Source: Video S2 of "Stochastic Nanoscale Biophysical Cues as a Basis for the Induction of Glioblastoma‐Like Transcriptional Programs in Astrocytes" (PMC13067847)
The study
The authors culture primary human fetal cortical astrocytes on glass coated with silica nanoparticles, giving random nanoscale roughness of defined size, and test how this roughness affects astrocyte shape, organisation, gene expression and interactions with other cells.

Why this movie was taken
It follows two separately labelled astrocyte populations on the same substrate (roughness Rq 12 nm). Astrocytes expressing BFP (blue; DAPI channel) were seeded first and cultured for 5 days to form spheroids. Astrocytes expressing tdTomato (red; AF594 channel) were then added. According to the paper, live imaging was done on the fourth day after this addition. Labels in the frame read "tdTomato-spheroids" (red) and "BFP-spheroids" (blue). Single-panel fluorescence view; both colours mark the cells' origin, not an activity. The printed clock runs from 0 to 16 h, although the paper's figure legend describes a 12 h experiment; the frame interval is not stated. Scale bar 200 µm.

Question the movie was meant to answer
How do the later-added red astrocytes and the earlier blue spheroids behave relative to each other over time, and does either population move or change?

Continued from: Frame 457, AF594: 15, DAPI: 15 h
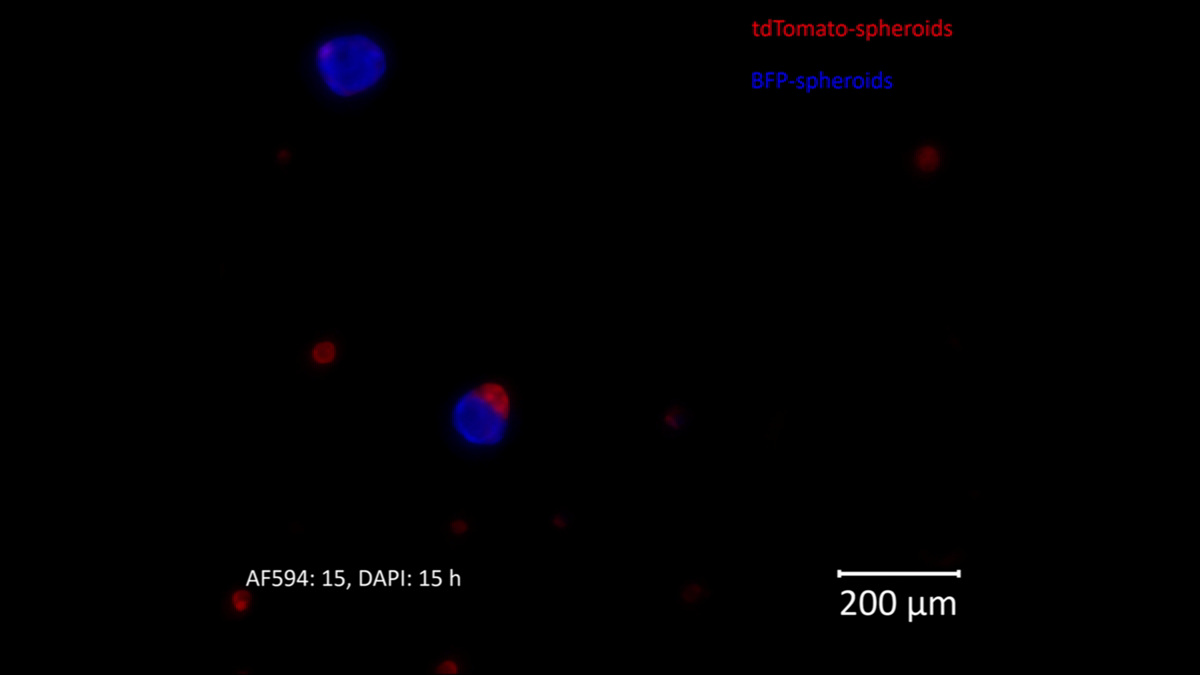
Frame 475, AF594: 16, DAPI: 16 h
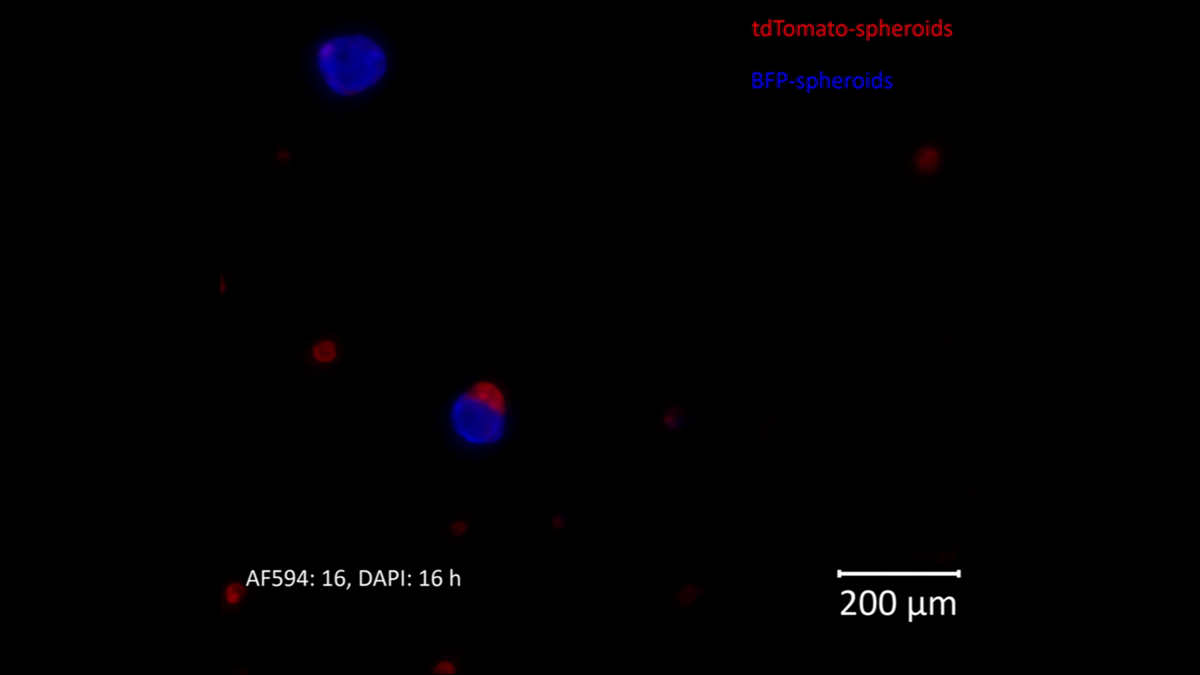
The tdTomato cap again swings around the lower BFP spheroid, by about 10 µm or 12°, while their junction holds. The turn builds gradually and is fastest at the end of the interval; the interface tilts by the same angle without shortening, and the spheroid's centre shifts only a few micrometres. The texture inside the spheroid turns the same way by roughly 7°, so the pair probably rotates partly as one unit. The rest is probably the cap sliding or reshaping over renewable cadherin contacts, which fits a blunt corner on the spheroid's far side that hardly turns, though the outline is a weak landmark. The label boundary remains sharp, so by 16 h the aggregates have docked and partly rounded together without visible cell mixing.

Free tdTomato astrocytes are still mobile: the lower-left body moves about 15 µm away from the pair, and another appears at the left edge, possibly the one that left earlier. The larger BFP spheroid stays compact and in place. Across the movie, tdTomato bodies do most of the travelling, while BFP spheroids move little, sometimes turn on the spot, and never disperse.

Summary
Astrocytes balance grip on the substrate against cohesion with one another. Here the BFP astrocytes are already compact spheroids at 0 h and remain so, while tdTomato astrocytes range from dim, spread bodies to rounded ones and a cluster of roughly 60-70 µm. That cluster approaches the lower BFP spheroid in stop-and-go steps and touches it by about 2 h. It slides around the rim until 3 h; at 3-4 h the spheroid turns with it and a short taper forms between them. The contact broadens at 5-6 h. The two jump together around 7 h, pause, and by 10-11 h share a smoother outline, with the cluster a cap on the spheroid. Later swings of the cap, until 16 h, are largely the pair turning as one unit. Visible centres draw from about 140 µm apart to 80 µm at contact, 50 µm at 7-8 h and 45 µm at the end. Cadherin adhesion and actomyosin tension probably drive this; neither is labelled. The labels show no clear intermixing.

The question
The movie answers this partly. It clearly shows that tdTomato bodies do most of the travelling, each on its own heading, while BFP spheroids shift only slightly and never disperse; an apparent jump of the larger one at 7-8 h is a misplaced image tile. The lower one does rotate, before contact and together with its cap. One tdTomato cluster joins a BFP spheroid: separate at 0 h, touching at 2 h, broadly attached at 5 h, capping it at 10 and 16 h. The larger BFP spheroid carries tdTomato patches at its rim from the start, and the lower one a smaller patch, but their arrival was not filmed. Attraction remains unproven, because there is one docking event and other bodies ignore or leave spheroids. Projection limits any claim about internal mixing. Without another roughness for comparison, the substrate's role cannot be judged.

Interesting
Shape merges well ahead of cell exchange. The pair rounds together, yet its label boundary stays sharp at 16 h; a small two-label body nearby also keeps its labels largely apart. The cells may be too cohesive to swap neighbours. I am fairly sure of the boundary, less of the cause. Confocal imaging over days, with cadherin or myosin inhibition, would test it.

Rotation reports adhesion. The cluster first slides over a spheroid that does not turn; from 3-4 h the spheroid usually turns with it, except around 5 h, when the two turn in opposite senses as the taper shortens. Force therefore appears to cross the contact before it visibly broadens. I am fairly sure of the turning, from surface marks and internal texture, less of its cause. Junction labels and traction measurements would test it.

The joined pair covers roughly a fifth less projected area at 16 h than at first contact, while the larger BFP spheroid and a free tdTomato body change by only a few percent, so fading label is not the explanation. The aggregates may be compacting, or the cluster may be climbing over the spheroid. Three-dimensional volume measurements would distinguish these.

Several rounded tdTomato bodies, about 35-40 µm across, show bright rims and dim centres (2, 5 and 16 h). They could be small aggregates with a cavity or a less fluorescent core, or an effect of focus. I am unsure. Nuclear and viability dyes with optical sections would tell.

